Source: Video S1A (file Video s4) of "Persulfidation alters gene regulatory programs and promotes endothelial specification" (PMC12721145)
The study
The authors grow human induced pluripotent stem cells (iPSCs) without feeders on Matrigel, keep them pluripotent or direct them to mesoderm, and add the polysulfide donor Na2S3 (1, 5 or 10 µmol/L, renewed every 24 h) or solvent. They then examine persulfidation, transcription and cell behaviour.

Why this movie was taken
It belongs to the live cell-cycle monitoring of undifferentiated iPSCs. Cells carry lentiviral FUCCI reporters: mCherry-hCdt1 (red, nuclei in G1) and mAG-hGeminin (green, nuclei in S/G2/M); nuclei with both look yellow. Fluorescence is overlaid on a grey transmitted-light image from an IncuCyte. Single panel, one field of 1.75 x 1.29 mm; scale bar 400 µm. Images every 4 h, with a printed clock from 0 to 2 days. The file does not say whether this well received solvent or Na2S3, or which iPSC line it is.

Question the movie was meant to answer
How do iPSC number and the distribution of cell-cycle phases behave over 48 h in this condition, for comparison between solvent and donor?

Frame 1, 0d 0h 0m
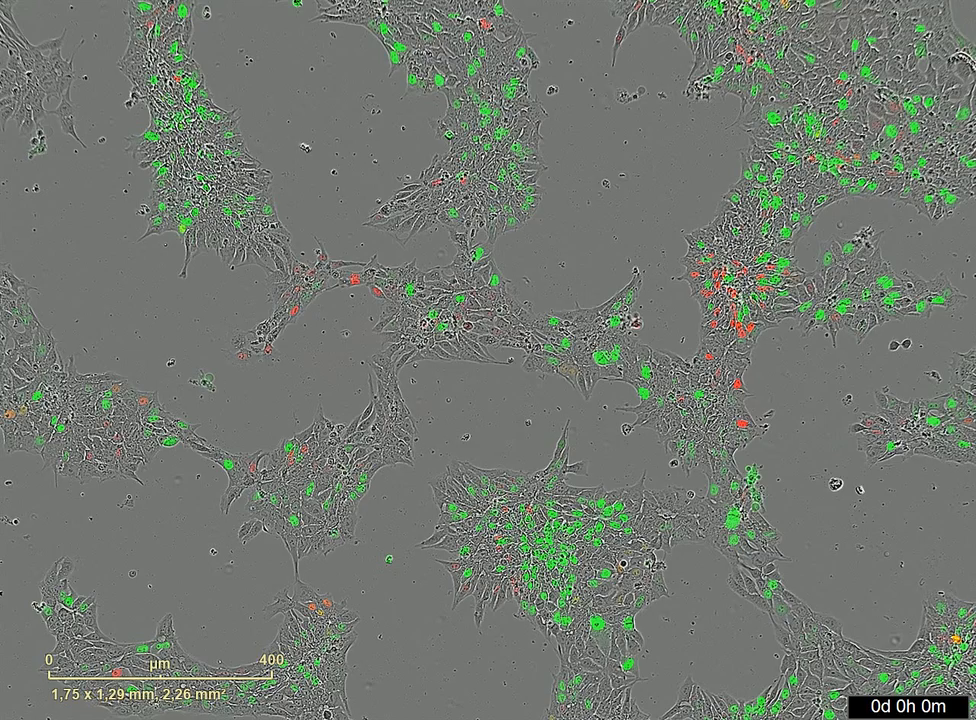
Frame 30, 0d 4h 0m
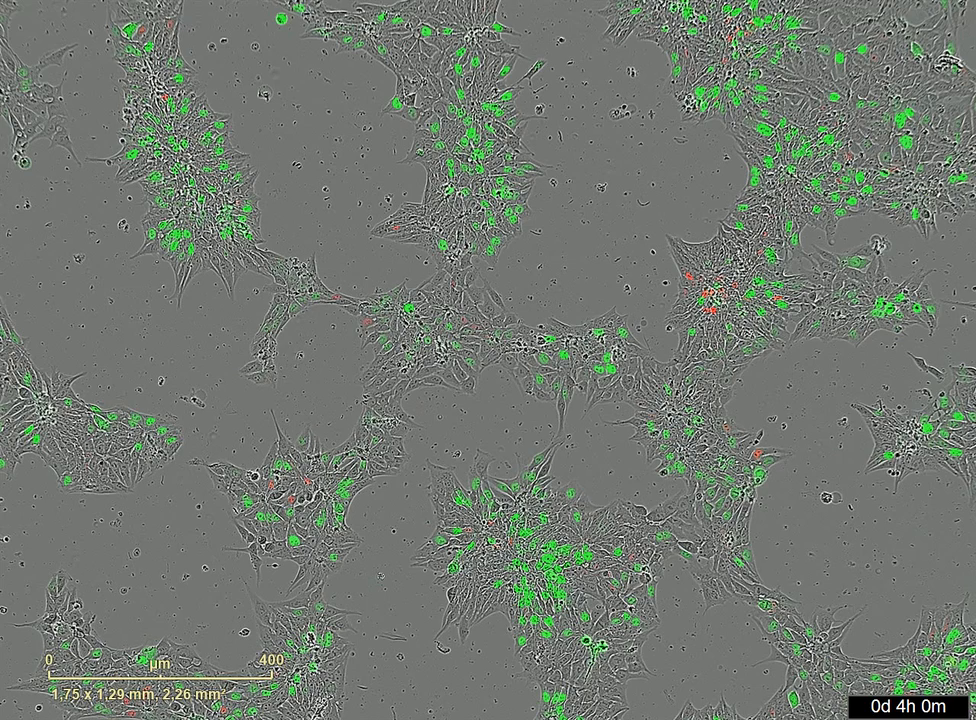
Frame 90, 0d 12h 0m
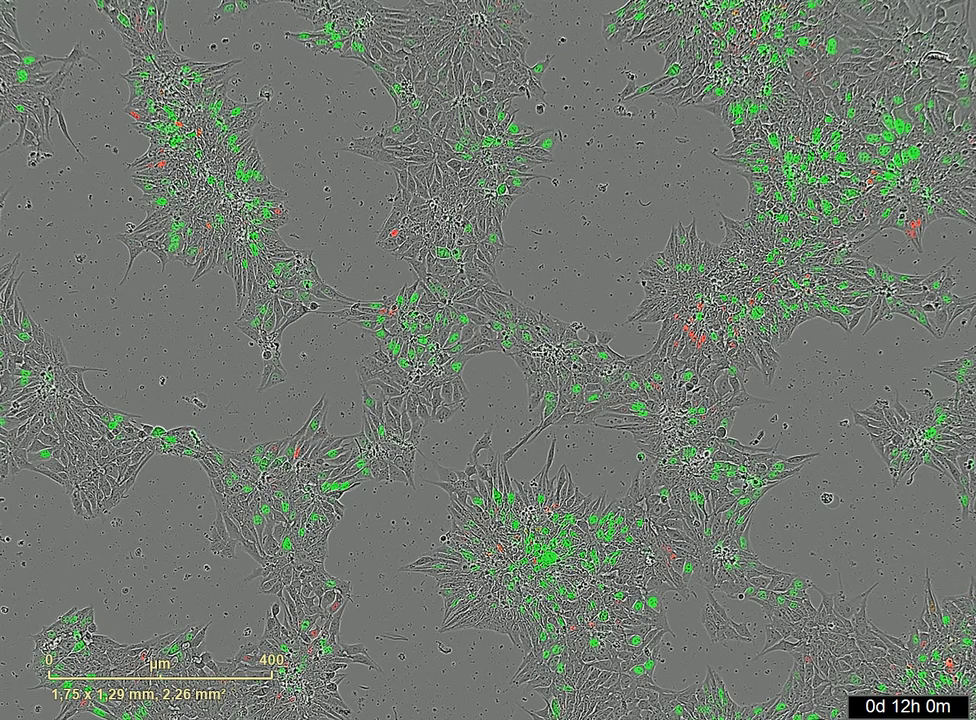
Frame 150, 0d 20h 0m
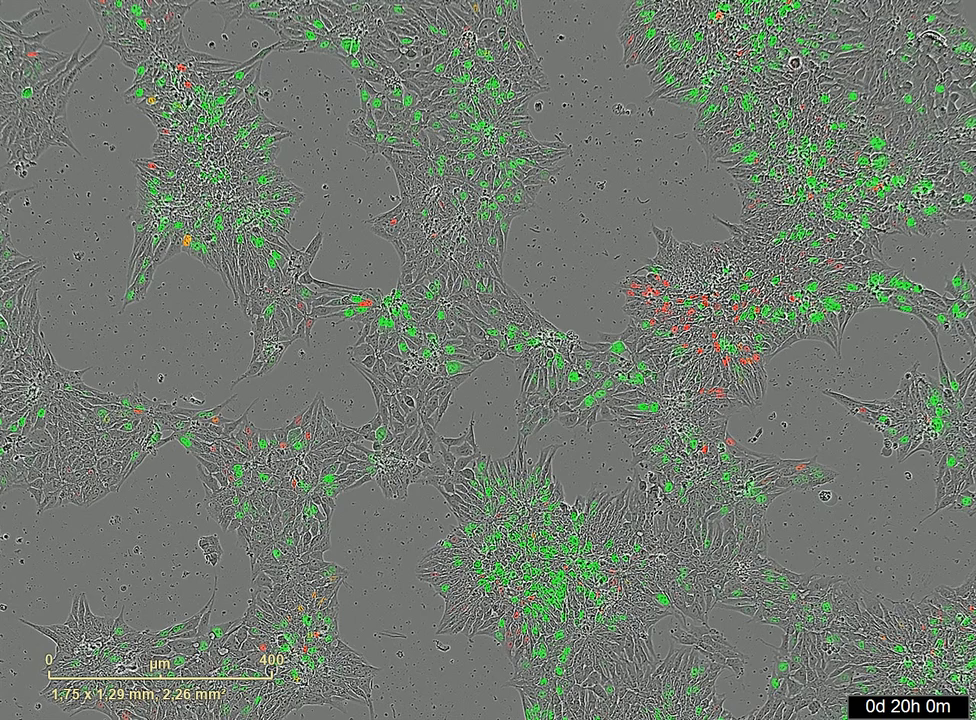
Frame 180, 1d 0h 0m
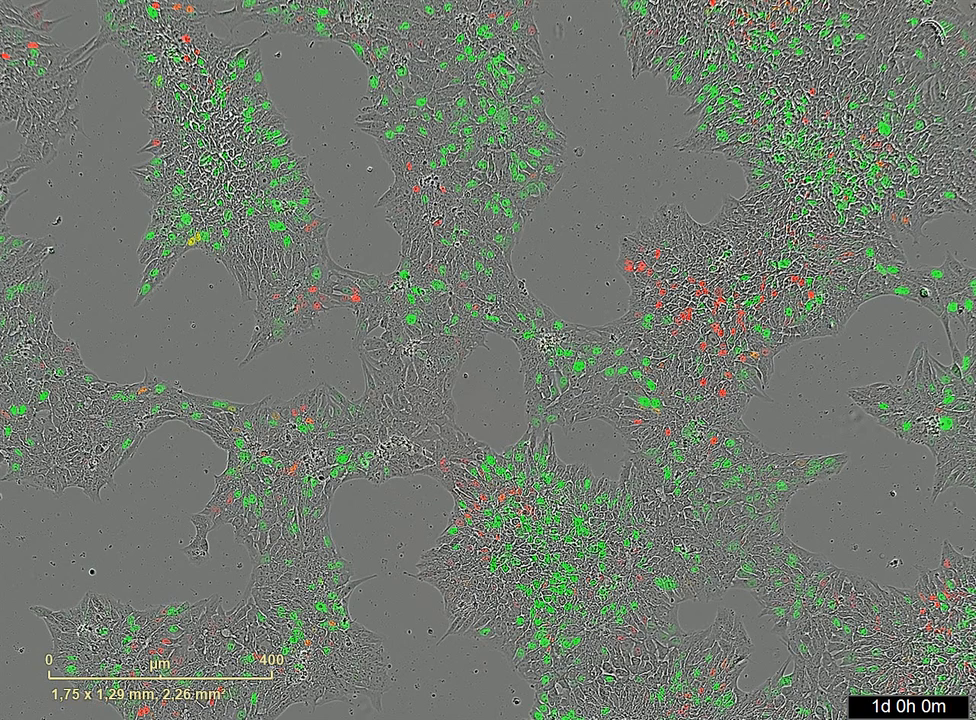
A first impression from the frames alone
Field-wide G1 reporter wave: hCdt1 dips 4 h after the start and again 4 h after the 24 h mark. Seen: hCdt1 nuclei fall from 0h to 4h (about 60 to 20), recover by 1d 0h (about 123), fall by 1d 4h (about 94) and recover by 1d 16h (about 150). Earlier notes record the same clock times in companion well s5. Known: SCF-Skp2 clears hCdt1 at S-phase entry, and a steady unsynchronised population should hold its phase fractions constant. Inference: a shared event, probably medium renewal or plate handling, pushes G1 cells into S phase or transiently lowers hCdt1 or its detection. If it is real, phase fractions read at one time after dosing would be confounded by feeding, which matters here because the donor is renewed every 24 h. Only two dips are seen, and a higher red background at 0h and 1d 0h may exaggerate both.

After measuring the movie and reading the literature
G1 reporter falls after likely medium changes
In two wells of stem cells, the marker of cells that have not yet begun copying DNA falls sharply within four hours of the start and more weakly after 24 hours, both just after what looks like a medium change, but whether fresh medium makes the cells move on is untested.

The needed tests, an unfed or staggered well and DNA-synthesis labelling, do not exist in these files, and the one control I could run counts against half of the claim. At sparse sites chosen on a red (hCdt1, G1) nucleus, red fell at 8 of 12 between 24 and 28 h (54 to 46), no better than at 16-20 h, when no feeding is seen (6 of 12; 47 to 34). The 0-4 h fall does stand out: 9 of 12 sites, 45 to 19, while green rose 63 to 74.

Field counts agree. Over 13 real images red objects in the main movie go 92 to 38 at the first event and 176 to 135 at the second; s5 goes 101 to 48 and 207 to 155. But 28 h is no lower than 20 h in either well (119 versus 135; 150 versus 155), so the second event is largely a one-image peak at 24 h. Both falls survive local background subtraction, in 27 of 36 block-events.

The timing has a visible correlate. At 24 h, and in the same way at 0 h, debris is sparse, clear areas are cleaner and colonies have retracted their spikes; this has reversed four hours later. I read this as a recent liquid exchange, consistent with fresh donor every 24 h. The exchange is inferred.

Two readings remain. Cells may accumulate in G1 as medium ages and enter S on refeeding. For the first dip this fits: green does not fall, green brightness is steady, and red stays low to 12 h before climbing. Or red is overread just after handling. Red haze is raised at those images, red jumps at 24 h in 4 of 4 movies including mesoderm, double-positive nuclei fall in 4 of 4 well-events, and s5 green does not rise at 28 h. Probably both contribute, with optics weighing more at 24 h. One isolated s5 pair turns from red to green between 24 and 32 h, but such changes also occur at 16-20 h. Patch matching did not settle it.

The paper plots the pattern without remark: Fig. 2A G0/G1 counts dip at 4-8 h, peak at 24 h and sag afterwards in solvent; the text says only that proliferation was unaffected. The main well is the solvent one, so sulfide is not required. Mouse FUCCI ESCs are already known to delay in G1 before, and re-enter S after, medium change. What is left is a human iPSC, hCdt1 version in two wells: ordinary in kind, useful mainly as a caution about time since feeding.

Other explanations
(1) Red signal or detection boosted in the two post-handling images (temperature, focus, haze): about 25% alone for the first dip, about 50% as main cause of the second. For: red haze in clear areas (s5 1.30 at 0 h, 1.13 at 24 h; main 1.03 at 24 h; otherwise about 1.00), red jump at 24 h in 4 of 4 movies, double-positives fall together with red. Against: falls survive local background subtraction; green median peak stable (main 104 to 97); a gain loss would need to be to 0.3-0.5x at 4 h and about 0.6-0.7x at 28 h; red stays low from 4 to 12 h, so 0 h inflation alone does not make the later rise. (2) hCdt1 loss without S entry: about 10%, not excluded; EdU needed. (3) Natural partial synchrony since seeding: about 10%; both wells would share it. (4) Polysulfide as necessary cause: excluded for these wells, because the solvent well (main) falls too. (5) Counting noise: unlikely for the first dip; not excluded for the main-movie second dip.

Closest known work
PMC8915856 (opened): mouse FUCCI ESCs in an IncuCyte drop to a green (S/G2/M) nadir near 24 h after feeding, then re-enter S-G2-M after medium change; 12 h feeding relieves it; lactate acidosis or depleted nutrition suggested. Same kind of event, better controlled and finer in time. Left as new here: human iPSCs in E8, a red hCdt1 readout, two wells. PMC3577833 (opened): FGF2 in hESC culture falls by over 50% in 4 h and is nearly gone at 24 h, spiking with each feed; possible trigger, untested here. PMC4388338 and PMC7866866 (not opened): FGF2 instability.

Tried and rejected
Thresholds 20-80, local background subtraction, gain sweep, nine-block counts and double-positive counts. Sparse-site montage with a 16-20 h control: supports the first dip, not the second; sites were chosen on a red nucleus, so some fall is expected by selection, and crops are fixed while cells move. Patch matching was inconclusive: 5-12 usable red patches per iPSC interval; red gain 0.58 and 0.64 at 24-28 h versus 0.57 and 0.73 at 28-32 h, so not specific to the event; matched iPSC patches showed no clear red brightening at 20-24 h (0.81, 1.12), mesoderm did (1.43, 1.21). Checks returned nothing. My earlier statement that red declined at 44 h without feed signs is withdrawn: clear area was too small to tell. EdU, staggered feeding and unfed wells cannot be tested from these files.

